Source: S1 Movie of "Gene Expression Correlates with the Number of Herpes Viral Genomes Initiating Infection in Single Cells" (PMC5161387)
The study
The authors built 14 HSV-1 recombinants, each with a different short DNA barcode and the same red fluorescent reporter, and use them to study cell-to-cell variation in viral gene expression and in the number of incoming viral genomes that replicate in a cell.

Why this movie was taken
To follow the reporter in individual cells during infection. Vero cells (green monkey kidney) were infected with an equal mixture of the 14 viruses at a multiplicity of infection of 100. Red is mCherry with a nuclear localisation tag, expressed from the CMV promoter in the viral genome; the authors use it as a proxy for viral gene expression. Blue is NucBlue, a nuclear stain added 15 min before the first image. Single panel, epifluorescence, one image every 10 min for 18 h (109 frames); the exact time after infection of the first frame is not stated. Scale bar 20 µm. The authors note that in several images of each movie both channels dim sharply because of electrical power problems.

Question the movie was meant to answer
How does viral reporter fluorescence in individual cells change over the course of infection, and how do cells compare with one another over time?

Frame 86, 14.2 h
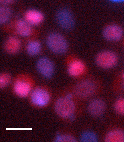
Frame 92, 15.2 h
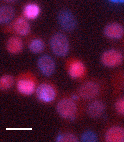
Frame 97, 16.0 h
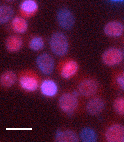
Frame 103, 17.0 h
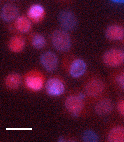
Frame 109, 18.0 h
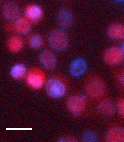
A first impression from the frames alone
Two-step reporter loss: cytoplasmic haze goes within one interval, the nuclear pool drains over more than an hour. Seen: at 16.3 h the haze drops and NucBlue doubles relative to other nuclei within ten minutes. Nuclear mCherry then declines gradually, to about a tenth of the 16.0 h total by 18.0 h, passing through a pale disc wider than the nucleus. Known: a small soluble fluorescent protein usually leaves a permeabilised cytoplasm within minutes. Inference: the plasma membrane fails first, and the nuclear envelope or NLS-dependent binding then limits exit. The drain rate would report how intact the nuclear barrier is at the moment of lysis. Alternatives are a small membrane lesion, or slow diffusion from a cell still covered by neighbours.

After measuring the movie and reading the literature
Dying infected cell's reporter lingers outside its nucleus
In the one infected cell that lost its red reporter, part of the signal beside the nucleus dropped within one 10-minute frame, but the rest stayed for about 40 minutes while the nucleus dimmed, then vanished, so the nucleus was probably not the only barrier slowing the loss.

Several tests this claim needs cannot be run here: there is no impermeant dye, cytosolic reference protein, membrane or envelope marker, or sampling faster than 10 min. The event is also single. Of about 22 nuclei followed in S1 from frame 94, one lost most of its red; of about 16 in S2, none did.

That one loss is real. Nuclear mCherry falls from 177 at frame 97 to 20 at frame 109, with a time constant near 42 min, while reference red is steady and the nucleus stays sharp in NucBlue. NucBlue rises about 1.8-fold between frames 98 and 99, after a slower rise in its integrated value.

The stated two-step pattern holds only in part. Beside the nucleus, on the side where the cytoplasm lies, red above the blur control falls by about half in the first interval, from 49.7 to 24.9. Farther out the fall is within error. The signal then persists for 40 min, while nuclear red drops from 170 to 70, and collapses to 5.9 by frame 106. I first read a refilling of the cytoplasm from the nucleus, but that rise is about 1.3 standard errors and I withdraw it. What is seen is persistence followed by collapse.

The likeliest reading, at about 60%, is that the nucleus and a leaky cell remnant both slow escape, so the drain rate cannot be read as nuclear-envelope integrity alone. The reader's version survives as a rival: steady nuclear leakage could keep feeding the cytoplasm, and a small nuclear residue outlasts the cap. Part of the first fall may be contraction, because the nuclear mask also shrinks, though total red drops by about 20% in that frame. Membrane order, the cause of lost retention and ownership of the cap are untested.

The NucBlue jump is not a reliable clock for lysis. None of five other flagged cells lost most of its reporter, though only one had a larger jump and two dimmed somewhat. S3 shows one cell spreading its signal without losing it and another vanishing by eye, not the sequence.

The authors already attribute falling traces to cytopathic effect and lost focus and plot whole-cell values (Fig 2; S3 Fig). The nearest paper opened reports protein loss after dye entry in dying macrophages; nuclear-pore damage in HSV-1-infected Vero cells is known from electron microscopy. Nine searches found no NLS-reporter drain of this kind in HSV-1, which is not proof of absence. This is one new example of a known kind.

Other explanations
(a) Reader's two-step model, nucleus limiting throughout (about 25%). For: one-frame partial cap loss; nuclear residue when the cap is near background; a cap fed by nuclear leakage could look steady. Against: near-constant cap while the nucleus falls 2.4-fold, then collapse within 30 min.
(b) First drop is shape change or rounding, with leakage only afterwards (about 15%, can coexist with the best explanation). For: nuclear mask 225 to 174 px, nuclear mean unchanged 166 to 170, outer cap drop not significant. Against: about 20% fall in total red in the same frame.
(c) Focus loss, suggested by the authors for falling traces (under 5%): NucBlue stays sharp and brightens.
(d) Bleaching, dimming, display (under 2%): 21 of about 22 nuclei keep at least 73% of their red.
(e) NucBlue jump as a specific lysis marker: not supported. Of five other cells flagged in S1 and S2 with relative jumps of x1.39-2.65, none loses most of its red. Only one exceeds this cell's x1.79. Against my point: two of the five do lose some red (S1 lower cell 135 to 91 in nuclear mean; S1 top cell about 188 to 155, near the image edge), so damage in those cells is not excluded.

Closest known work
Nearest opened: PMC5682879 (passages): single pyroptotic macrophages lose GFP/tdTomato starting 4-5 min after Sytox Blue entry, more slowly with glycine. Same: fluorescent protein loss in individual dying cells, rate depending on the membrane lesion. Differs: no virus, no nuclear-targeted reporter, and dye entry measured directly.
PMC6584977 (opened, passages): nuclear pore and envelope impairment in HSV-1-infected Vero cells by electron microscopy; a plausible cause of lost nuclear retention. Differs: fixed cells, no reporter leakage.
PMC6294780 (opened, passages): nuclei round and condense with plasma-membrane rupture in pyroptotic macrophages; organelle proteins spill. Differs: no NLS drain.
PMC5161387 (source, opened): loss of fluorescence as cytopathic effect, no compartments.
PMC10611922 (abstract only): soluble proteins leave pyroptotic corpses, organelles stay.
PMC7132277: not readable here; title only.
Left as new: only the time course of an NLS reporter in nucleus and cap in one HSV-1-infected Vero cell.

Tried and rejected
My first draft said the cap 'rises' as the nucleus empties; with errors this is about 1.3 SE and is withdrawn. It also said other cells brighten 'as much or more' and keep their reporter; only one of five exceeds this cell's jump and two lose some red, corrected. Free two-compartment fits: degenerate, parameters at bounds. Half-width of red versus blue: unstable beside a neighbour. Whole-ring mean: mixes nuclear blur and neighbours. First masked cap: empty at f96-98. A neighbour-ring control was tried, but the automatic pick switched between nuclei (distance 28-37 px), so only its broad stability is used. Colour tracking of the vanishing S3 cell failed at f60; its loss is by eye and may be detachment.

